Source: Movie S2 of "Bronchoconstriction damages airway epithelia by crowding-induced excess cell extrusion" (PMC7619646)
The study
The authors keep lung slices from mice alive ex vivo, some from mice first immune-primed with an allergen (ovalbumin or house dust mite, HDM) to produce asthma-like airways. They add methacholine (MCH), a drug that acts on airway smooth muscle and is used in asthma diagnosis, and examine the epithelium lining the airways.

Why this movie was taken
It is the HDM-primed example, to be compared with a slice from an unprimed mouse in a separate movie. It shows one bronchiole in a lung slice from an HDM-primed mouse (priming scheme "HDM B"; the matching figure says 2-week priming) during a 0.5 g/mL (500 mg/ml) MCH challenge. Single panel, transmitted light (brightfield is stated for the companion movie), with no fluorescent marker. The printed clock is min:sec and runs from 00:00 to 15:00; 61 frames, so about 15 s apart. The scale bar is unlabelled in the movie; it is probably 50 µm, as in the matching figure.

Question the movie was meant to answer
How do an HDM-primed bronchiole and its epithelium behave over 15 min of methacholine?

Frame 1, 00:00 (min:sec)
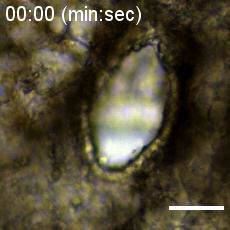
The system is a small conducting airway kept alive in a lung slice: a single-layered epithelium of mainly ciliated and secretory club cells lines the lumen, smooth muscle wraps around it, and alveolar tissue tethers it from outside. Normally the epithelium forms a tight, self-cleaning barrier, while muscle tone sets the airway's calibre. Methacholine mimics acetylcholine, acting mainly at the muscle's M3 receptors (PMC3652127), which raise calcium and drive actomyosin contraction. The epithelium's base must then fit a shorter perimeter, so its cells have to fold, heighten or crowd; in other epithelia, crowding can trigger extrusion of live cells (PMC12571905). HDM priming makes mice hyperresponsive in vivo, yet constriction in their lung slices need not be stronger (PMC12400833), so the experiment asks how both muscle and lining respond.

At the start the bronchiole is open, with an elongated outline roughly 115 by 65 µm if the bar is 50 µm. Only the part toward the rounded end is plainly clear; toward the narrow end the outline is filled by blurred, cell-scale mottling, probably the epithelium of an obliquely cut wall lying out of focus. In focus, the lining is a thin, continuous refractile rim, smooth around the rounded end and slightly ruffled at the narrow end. A small bright body sits against the luminal wall near the rounded end, possibly a protruding or shed cell. Muscle cannot be distinguished without a label, so narrowing of the outline will be the readout of its contraction.

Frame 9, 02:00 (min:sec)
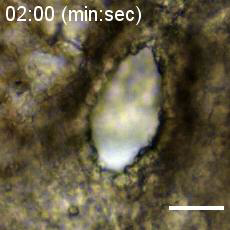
The airway has begun to respond in its lining rather than its calibre: after two minutes the bronchiole is still wide open, its outline still roughly 62-64 µm across, so the muscle has yet to produce substantial closure. The drug may still be diffusing into the slice while muscle tension builds against the tethering alveolar tissue.

From about 01:00 the smooth rim at the rounded end becomes scalloped, and by 01:45–02:00 rounded, cell-sized bulges line it and part of the flank. The brightest, unobstructed part of the lumen also shrinks by about a fifth. A likely explanation is that muscle shortening is compressing the epithelium's base, making cells bulge or buckle before the outline narrows much. The surrounding tissue also shifts and brightens, so some of this texture may be a newly revealed plane of the wall.

The small bright body is strong through 01:15, then dims, but a fainter spot stays at the same place on the wall to 02:00, so it has probably slipped out of focus rather than left. No cell is clearly seen leaving the epithelium.

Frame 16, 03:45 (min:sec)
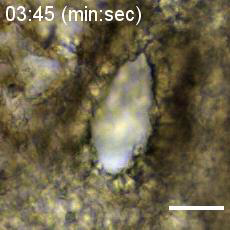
The smooth muscle is now shortening enough to narrow the airway: the lumen goes from roughly 64 to 55 µm across, while its length hardly changes. The squeeze is gradual and lopsided, with most of the inward movement on one flank, perhaps because muscle or alveolar tethering is uneven around the wall, though some whole-slice drift contributes.

The epithelium is yielding locally rather than thickening evenly. Near the rounded end, on the flank moving inward, a small bump appears by 02:15–02:30 and grows into a knobbly protrusion about 10 µm across by 03:15, still attached at 03:45. This is the size of one or a few cells, so crowded cells are probably being pushed apically, either as a buckled fold or as an early step toward extrusion; mucus or debris caught on the wall could look similar. Rounded bodies behind the opposite flank also become more distinct, perhaps compressed cells, although changing focus could do this. No cell has clearly detached.

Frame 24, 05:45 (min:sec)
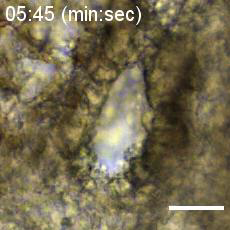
The muscle is still contracting and now shortens the airway's profile as well as narrowing it: the outline falls from about 55 to 50 µm across and from about 110 to 102 µm long. The narrow end draws inward mostly after 05:00, although tissue drift and a changing focal plane contribute.

The epithelium's deformation is spreading. The protrusion near the rounded end broadens into a knobbly cluster, and by 04:30–05:00 small, bright rounded bodies stand on both sides of that end, constricting it. One of them occupies the site of the bright body seen at the start, so it is probably the same cell or fragment returning to focus, still at the wall; the other is newly apparent. Another rounded body, about 10 µm across, becomes distinct midway along the flank that has moved inward from about 04:45 and persists. Cells are probably rounding up and being pushed apically as their base shrinks, a possible prelude to extrusion, but buckled folds or mucus remain alternatives.

The narrow end's rim stays much smoother, so crowding or attachment is probably uneven around the wall. The blurred patches within the outline sharpen gradually where they lie, which fits epithelium on the sloping wall better than shed cells. No cell clearly detaches.

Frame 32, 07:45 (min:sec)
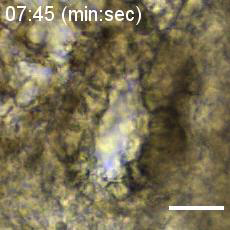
The airway now loses open space in two ways: its outline goes on shrinking while cells crowd into view inside it. The profile shortens from about 102 to 92 µm, largely as the narrow end draws inward and loses its smooth edge, and its width falls from about 50 to 45 µm. That removes roughly a fifth of its area, and the unobstructed bright part shrinks by a similar fraction. Muscle is therefore still shortening, with deformation now reaching the end that had been spared.

Along the previously bulging flank, one of the blurred patches becomes a distinct round body about 12 µm across by 06:45 and persists beside the wall. Just below it, a larger elongated mass swells inward by 07:30, leaving a clear channel of only about half the outline's width there. The round body resembles the rounded cells at the wall that are marked as extruding in the study's unprimed movie, so it is probably a cell rounding up and being pushed apically. Because detail sharpens inside the outline but not in the tissue around it, the sloping wall is probably also moving into focus as it is squeezed; a buckled fold or mucus remains possible. The masses stay against the flank, so complete extrusion is not shown.

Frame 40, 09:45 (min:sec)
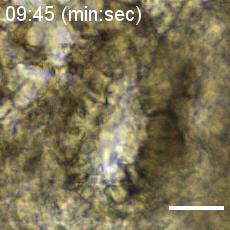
The airway is approaching local obstruction: the lining keeps filling the lumen while sustained muscle tone brings the walls slightly closer. The profile's width falls only to about 43 µm, but its unobstructed bright area drops by about 40%, and between the bulging flank and the opposite wall the clear channel shrinks from roughly 23 µm to a slit of about 10–13 µm.

The round body that looked separate at 07:45 loses its outline by about 08:45–09:00, joining the elongated mass beneath it in one knobbly, cell-textured bulge. This favours a packed clump or buckled epithelial fold over a single cell leaving, although retained mucus could help bind it. From about 08:45 the opposite wall also edges inward, and a rounded, cell-sized outline becomes clearer behind it. Farther along that wall, wedge-shaped outlines, probably tall epithelial cells, come to fan around a dark point where the smooth luminal border used to run. They suggest the lining there is thickening and folding around a cleft, though neighbours gathering round an extruding cell, or a newly focused plane, could look similar. The narrow end turns grainy and its lumen hard to trace, so closure there is uncertain. The material remains against the wall; no cell visibly detaches.

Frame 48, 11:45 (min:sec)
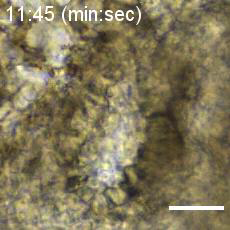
The airway's last clear channel is breaking up in this plane rather than steadily closing. The bright slit beside the bulging flank persists through 10:30, loses its outline by 10:45–11:00, and by 11:45 is mostly replaced by rounded, cell-sized patches. Yet the total unobstructed bright area barely changes over these two minutes, so the remaining gaps are being divided among cells more than eliminated. A brighter area remains near the rounded end, where some open space may persist. The flank beside the dark structure moves by only about 1 µm, so the muscle is probably holding its tone near a balance with the tethering alveolar tissue; the opposite edge is now too blurred to give a reliable width.

The bulging mass itself barely advances. Crowded cells or folds from the wall above or below this plane may therefore be spreading across the gap, while shed cells or mucus could also pack into it. Transmitted light superimposes these layers and cannot prove a complete seal. The rounded bodies bordering the rounded end stay in place, and no cell can be followed from the wall into the lumen, so extrusion remains an inference.

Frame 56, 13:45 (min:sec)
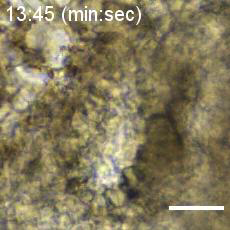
The airway is now holding its constriction while the crowded lining settles into the space that remains. The flank beside the dark, rounded structure hardly moves, so muscle tone is probably sustained near its balance with the alveolar tethers. Inside, the unobstructed bright area, steady over the previous two minutes, falls by nearly half; by about 13:00–13:45 it is mainly a thin axial streak, only about 5–7 µm wide, plus a brighter pocket near the rounded end. Opposing epithelial surfaces are probably nearly touching along this seam, although overlapping layers could hide or mimic an opening. Loss of space without wall movement points to slow rearrangement of the lining itself, or to closure just above or below this plane.

On the opposite flank, the wedge-shaped outlines keep fanning around their dark point and become somewhat clearer from about 12:45. Such a stable arrangement suggests cells crowded around a fold, supporting buckling as part of the obstruction, though neighbours closing around an extruding cell, or a shift of focus, may look similar. The rounded bodies at the rounded end stay in place. Still no cell can be followed out of the wall, so extrusion may accompany folding but is not demonstrated here.

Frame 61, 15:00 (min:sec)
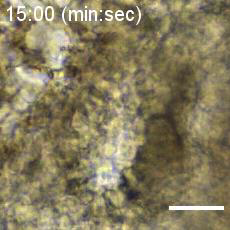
The airway ends the 15 minutes still constricted and nearly filled by its own lining, with no clear relaxation. The flank beside the dark structure stays within about 1 µm, so the muscle is probably holding steady tension while the epithelium makes only small local adjustments. The thin axial streak persists, and the pocket near the rounded end stays bright, if anything slightly brighter, so filling has stalled rather than gone to completion in this view. Just beside that pocket, a patch about 10 µm across that was already present takes on a rounder outline from about 14:30 and keeps it to 15:00. It is probably a crowded cell or the tip of a fold pressed into the seam, although mucus or a small focus change could look the same.

The wedge-shaped outlines stay fanned around their dark point, consistent with a stable fold. Over the whole movie, moderate narrowing of the outline accompanies a much greater loss of clear lumen, so buckled, crowded epithelium probably contributes strongly to obstruction, along with the sloping wall converging into view. Extrusion remains plausible, but no cell was followed out of the wall.

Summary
Airway smooth muscle sets a bronchiole's calibre, and its epithelium must fit whatever perimeter the muscle leaves. Methacholine activates muscarinic receptors on the muscle; as the muscle shortens, the lining must heighten, fold or lose cells.

The bronchiole starts open, its outline about 65 µm wide if the bar is 50 µm, with an obliquely cut wall probably showing as blur within it. By 02:00 its lining is scalloped while its calibre has barely changed. It narrows to about 55 µm by 03:45, as a knobbly protrusion grows near the rounded end, and to about 50 µm by 05:45 and 45 µm by 07:45. The outline then nearly stabilises, probably because muscle tension balances the alveolar tethers, while the lining, perhaps with mucus or shed cells, keeps filling the lumen. A clear channel of about 23 µm at 07:45 shrinks to 10–13 µm by 09:45 and breaks up by 11:45 with little net loss of clear area; that area then falls by nearly half by 13:45. A thin streak and a small brighter pocket remain at 15:00, without clear relaxation.

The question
The movie answers this partly. It shows clearly that this HDM-primed bronchiole constricts and stays constricted: compare 00:00, 03:45 and 07:45, then 11:45 and 15:00. Its epithelium changes from a thin, smooth rim to rounded, cell-sized bulges and masses, which probably crowd and buckle into the lumen (03:45–11:45).

The authors' caption calls this pathological crowding and extrusion. Some bodies here, especially at 06:45, resemble cells the authors mark as extruding in other slices, but no cell can be followed out of the wall. Focus shifts, the sloping wall, overlapping layers and possible mucus also prevent proof of complete closure. In the unprimed companion movie the airway stays wide open for the same 15 minutes with four cells marked as extruding at its wall, so the contrast lies in the degree of narrowing and crowding rather than in extrusion being present or absent. One airway each, of different size and cut, cannot establish what priming adds, and elsewhere HDM exposure did not increase constriction in mouse lung slices (PMC12400833). Replicate slices are needed.

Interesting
1. The lining deforms by 02:00, before much narrowing. Small muscle shortening may already crowd cells, or the drug may alter epithelial tension directly. Confidence is low to moderate, given the focus change. Three-dimensional imaging of membrane-labelled epithelium and muscle, with muscle-specific M3 deletion, could separate these.

2. The clear lumen keeps shrinking after narrowing of the outline slows (07:45–13:45), in steps: a large loss by 09:45, a pause to about 11:45, then a further loss. Slow epithelial rearrangement, secretion, or continued constriction above or below this plane could explain it. I am fairly confident of the sequence in this view, but not of its cause. Volumetric imaging with mucin and membrane labels, plus a relaxant added at the plateau, would test whether the obstruction outlasts muscle tone.

3. The two flanks deform differently. The largest bulges form beside a dark, rounded structure, possibly a neighbouring vessel, while the opposite wall thickens into a fan of wedge-shaped cells around a cleft from about 08:45. Neighbouring vessels and airways do make strain uneven around constricting mouse airways (PMC4989902), so uneven support or muscle could concentrate compression here. Confidence is low from one airway. Vessel, matrix and muscle staining after imaging, mapped against bulges and folds across many airways, would test this.

